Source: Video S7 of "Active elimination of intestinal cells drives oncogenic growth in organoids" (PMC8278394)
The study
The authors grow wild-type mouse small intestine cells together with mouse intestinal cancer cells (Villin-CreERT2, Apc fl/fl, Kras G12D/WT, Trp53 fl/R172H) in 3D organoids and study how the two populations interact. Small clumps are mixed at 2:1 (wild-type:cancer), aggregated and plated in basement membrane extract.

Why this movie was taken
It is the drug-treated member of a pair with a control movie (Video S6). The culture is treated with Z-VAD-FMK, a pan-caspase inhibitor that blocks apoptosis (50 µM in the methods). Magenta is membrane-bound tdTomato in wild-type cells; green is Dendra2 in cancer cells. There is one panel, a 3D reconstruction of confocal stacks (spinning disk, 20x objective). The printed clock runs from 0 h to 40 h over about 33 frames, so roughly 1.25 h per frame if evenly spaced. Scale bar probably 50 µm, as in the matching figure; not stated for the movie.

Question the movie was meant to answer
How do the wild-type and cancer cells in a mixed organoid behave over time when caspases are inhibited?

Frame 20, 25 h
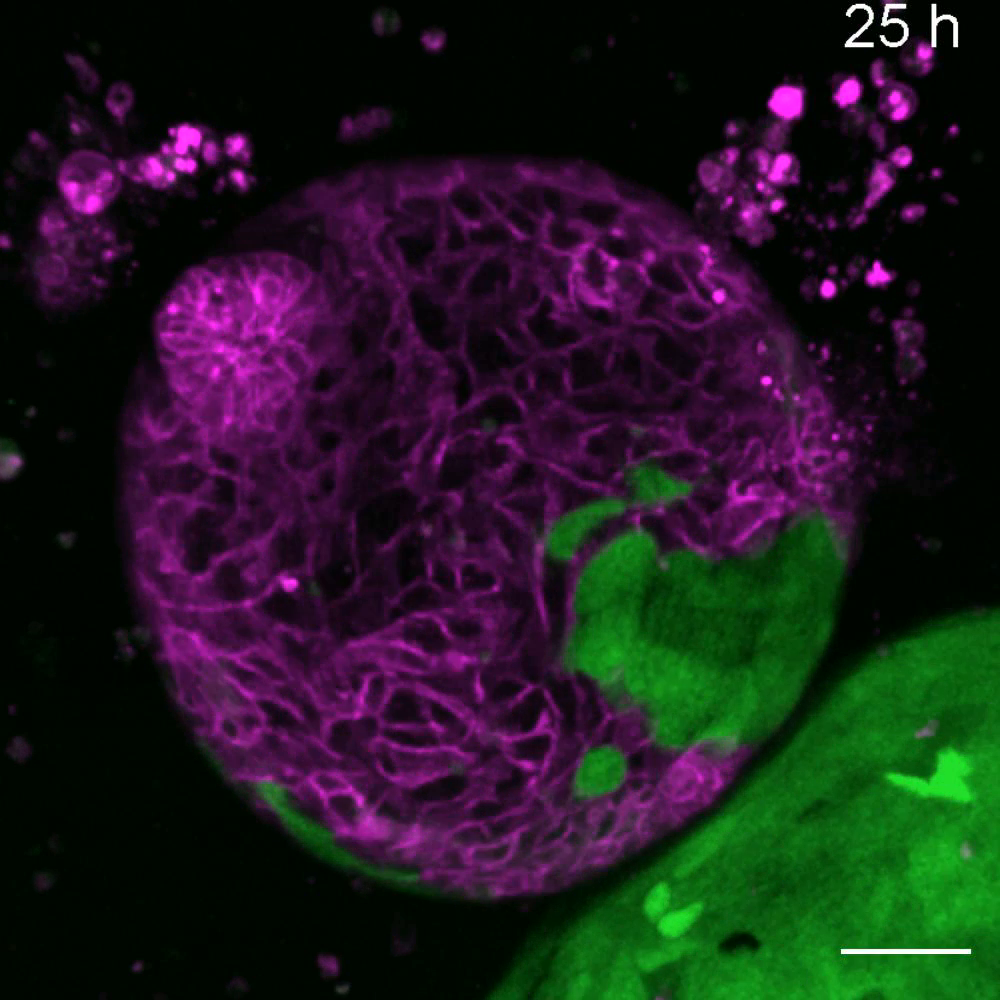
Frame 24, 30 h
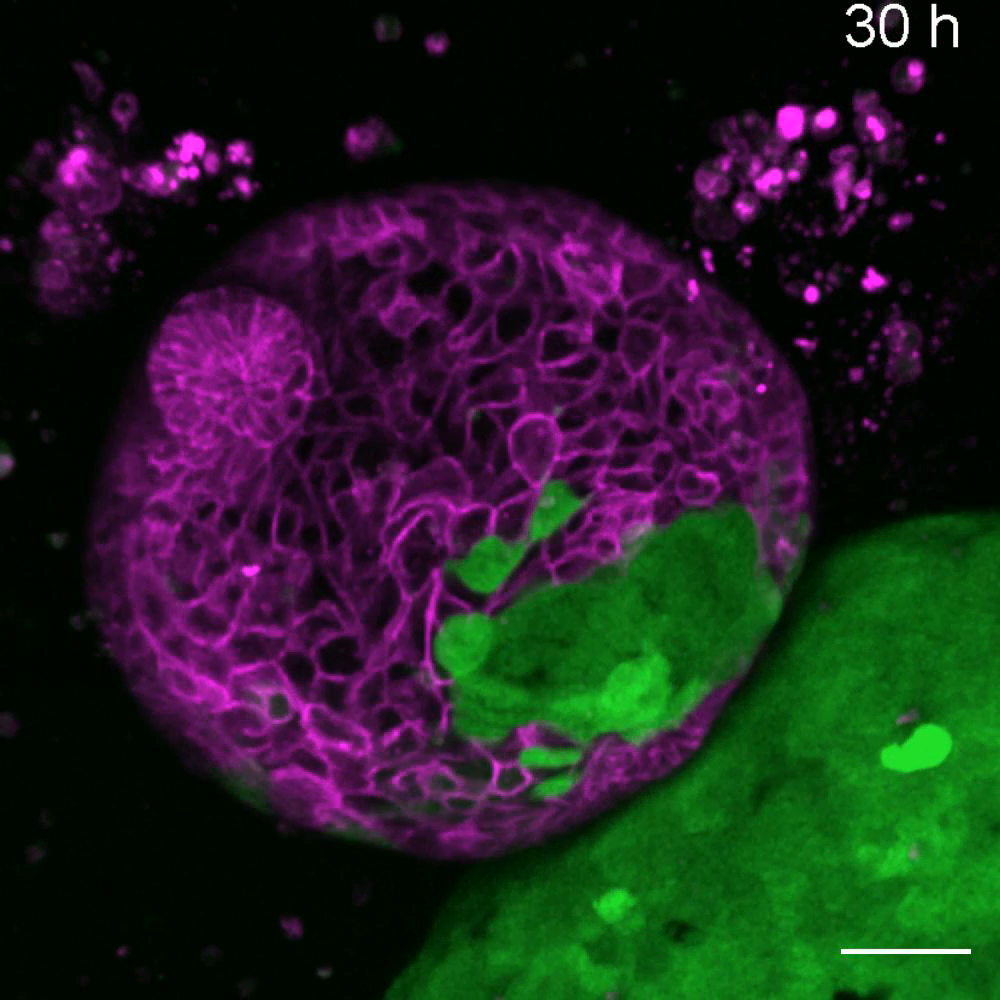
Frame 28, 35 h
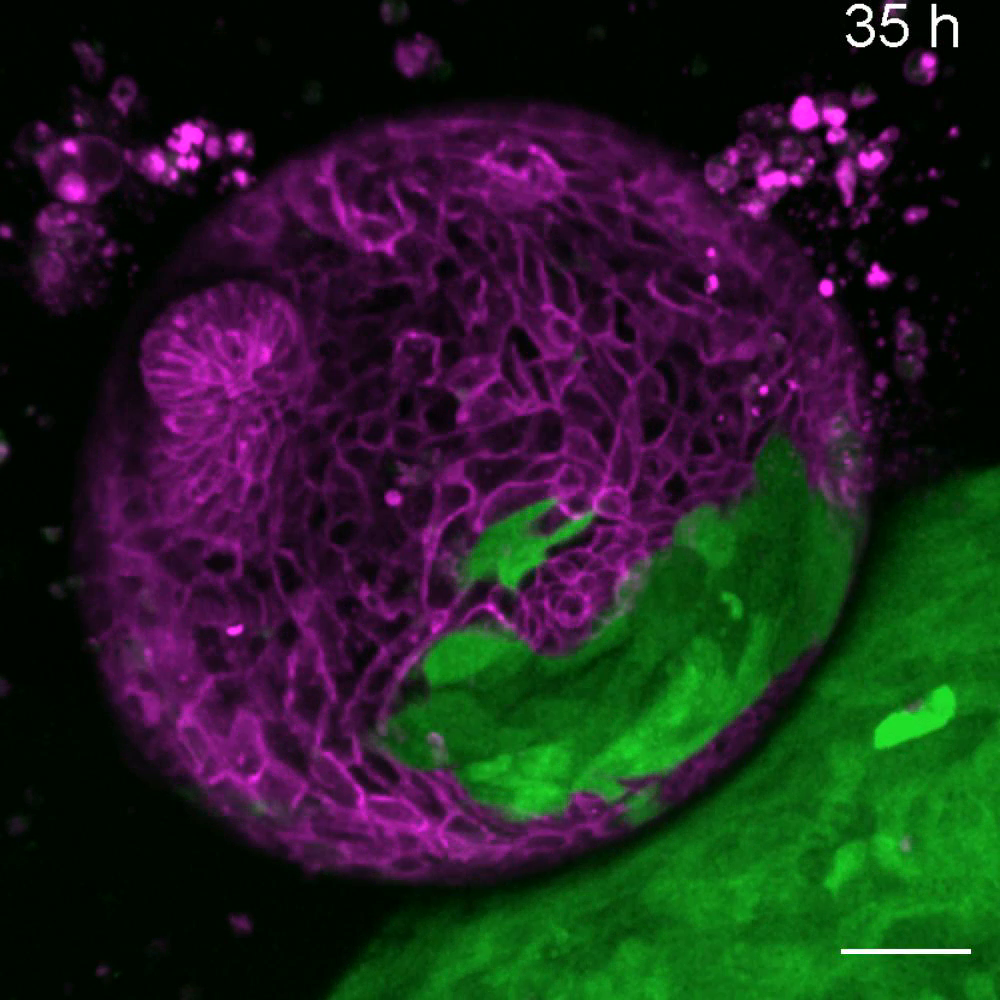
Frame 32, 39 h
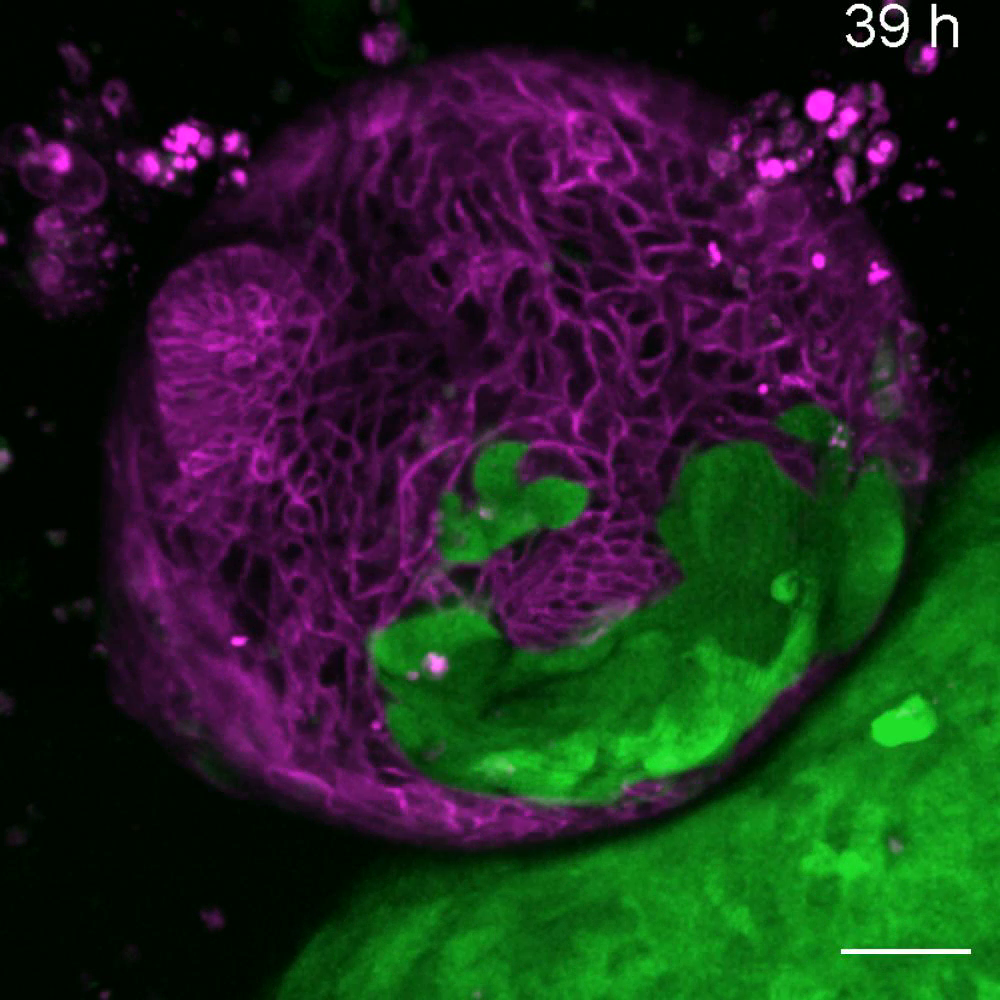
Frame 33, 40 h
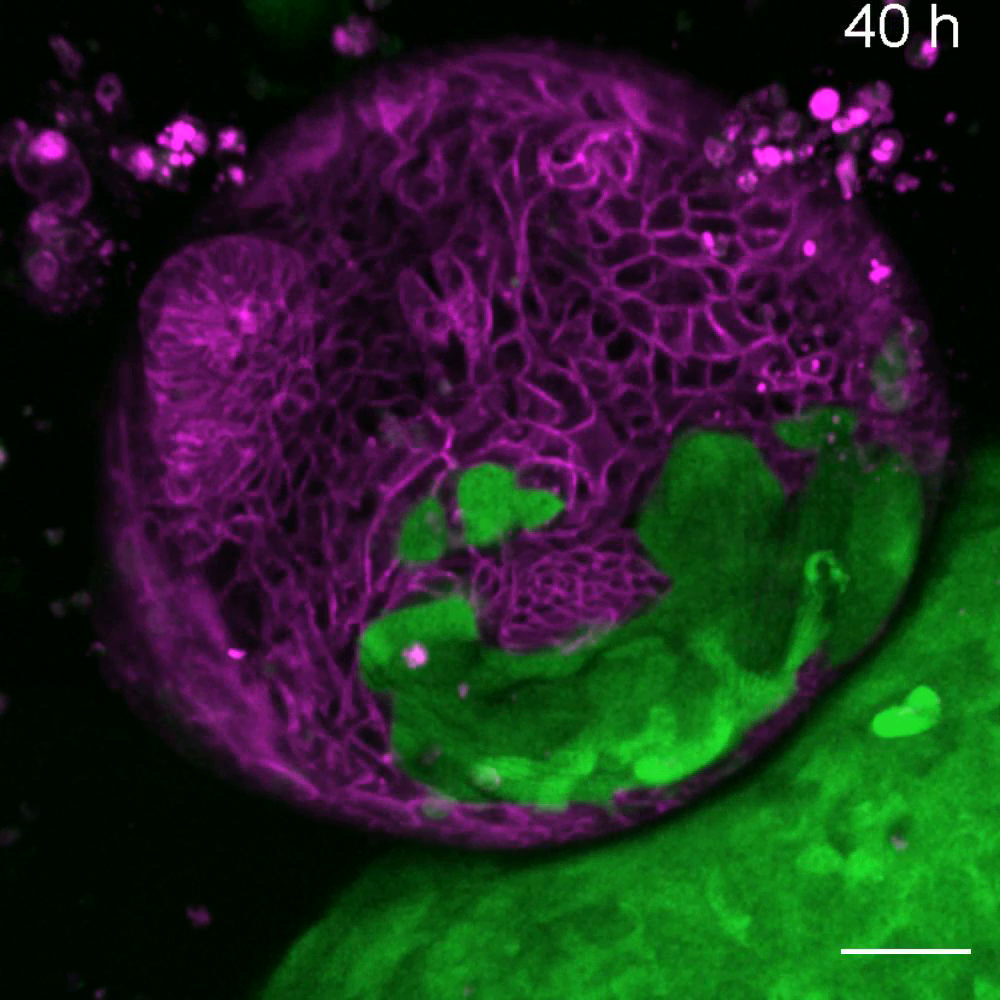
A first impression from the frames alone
A compact wild-type zone forms within hours in a pocket flanked by cancer cells. Frames show: after the 28-30 h deflation, wild-type cells here go from elongated outlines (32-33 h) to a tight cobblestone (34 h). At 35 h the cobblestone contains a small ring-centred rosette, and by 36-40 h it is a dense oval of narrow outlines. It stays packed while the shell re-inflates and other flank cells stretch. Established knowledge: intestinal crypt zones are compact, columnar and resist lumen inflation. Inference: the cancer neighbours, through signals or confinement, may induce or permit a new crypt-like wild-type niche instead of removing the wild-type cells. That would be an unexpected outcome when death is blocked. Compression, or an older cluster turning into view, are the main alternatives.

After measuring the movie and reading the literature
Normal gut cells pack tightly between cancer cells
In one drug-treated mixed organoid, one pocket of normal gut cells between patches of cancer cells became a tightly packed oval over about ten hours, but whether it is a new crypt, squeezed cells or an older cluster turning into view cannot be told from the film.

The tests that would settle this, markers, EdU, cell height and z-stack lineage, cannot be run on the film. The one causal test available came out against a general effect of cancer contact.

Intestinal crypts are compact patches of tall, narrow cells in an otherwise stretched wall. In mixed organoids the paper reports that crypts become rare and wild-type cells turn fetal-like. Does a compact wild-type zone nevertheless appear between cancer cells?

One does, as a shape, in one pocket of one organoid. It is visible in 9 of 9 frames from 32 to 40 h. Counted cells rise from 10 to 32 and median outline area falls from 564 to 384 px2, with reversals in three frames, while surrounding cells stay at 659-823 px2. The oval/surround ratio falls at 3 of 3 segmentation settings. Packing begins by 30-32 h, earlier than first reported, and the 'rosette' is a one-frame ring.

The shell loses about 32% of its volume by 30 h and regains it by 33 h, and the oval stays packed. Published work shows that shrinkage helps crypts bud and that budded crypts resist re-inflation. Yet another wedge at the lower cancer border looked like a palisade before the deflation, although its measured packing is weak. In Video S5, without drug, thin strips became an oval of tall cells. That makes 3 zones in 2 of 4 mixed movies. The other two do not show formation: the control pocket is tight from early on and later lost, and the S3 patch shrinks.

If cancer neighbours induced packing, bordering wild-type cells should be smaller generally. Outside the oval they are smaller in only 3 of 5 later frames, and larger in 2. In addition, Figure 3A'' shows almost no EdU in mixed wild-type cells, and pure organoids bud without cancer. Figure 5A' shows LGR5+ cells at an interface, but they are fewer overall.

Origin is mixed at best: flow tracking brings part of the oval from an older dense group, and division alone is unlikely to triple the count in ten hours (inference).

My reading: a crypt-like zone forming or regrowing, about 40%; compression, 30%; an older cluster carried in, 27%. A cancer-induced niche is about 8%. The paper prints the oval in Figure 2G' without comment. What is left as new is one pocket's time course, a modest lead for staining.

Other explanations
1. Passive compression by cancer growth, about 30%. For: pocket bounded by enlarging green areas; S3 patch shrinks; S6 pocket tight at 366-416 px2 then lost; Fig S1E/E' shows wild-type islands and cells shrinking when surrounded, in monolayers. Against: the oval's outline enlarges 2.6-fold (hand-drawn), unlike a patch only being squeezed. 2. Older compact cluster carried into view, about 27% as main cause. For: forward flow takes a dense cluster at (750,510) in frame 20 to (627,534) in frame 27, the oval's upper right; dense cells at the upper border in frames 14-16; a rise from 10 to 32 counted cells in 10 h is too fast for division alone (inference). Against: the lower left part fills in place between frames 24 and 27; the older cluster measured larger cells, 742 and 616 px2 (n=9 and 7). Flow is weak across frames 19-21. 3. Rim foreshortening or display artefact, under 3%: the oval faces the viewer and persists. Not exclusive causes: Z-VAD is not required for such an oval (1 island in S5); deflation was not required for the wedge, if the wedge is the same kind of event, but may have helped the oval.

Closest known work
Nearest opened: PMC11999871 (passages): lumen shrinkage at the onset of morphogenesis promotes crypt budding and budded crypts resist later inflation. Same shape history; differs in being pure wild-type organoids with crypt staining. PMC8278394 (source, opened): prints this organoid and shows LGR5+ cells at an interface, but reports crypt loss and does not describe the oval. PMC8666359 (opened, passages): the same group's protocol; reduced crypt-like structures, Paneth and stem cells in mixed organoids, the opposite overall trend. PMC8137148 and PMC12527130: search abstracts only, not opened. Left as new: only the time course of one wild-type pocket packing among cancer cells while its outline grows.

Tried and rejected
Cancer contact as a general cause of packing: not supported by the distance test. Repeated frames: none. Segmentation setting as the cause of the result: rejected, 3 of 3 settings agree. Z-VAD as a requirement: opposed by one S5 island. Sustained rosette: rejected, 1 of 9 frames. Silhouette area as a volume measure: unreliable because it includes debris, replaced by a circle fit. Measured wedge compaction: weak and reversed in frame 19. Searches found no report of wild-type crypt-like zones forming beside intestinal cancer cells; titles and abstracts only.

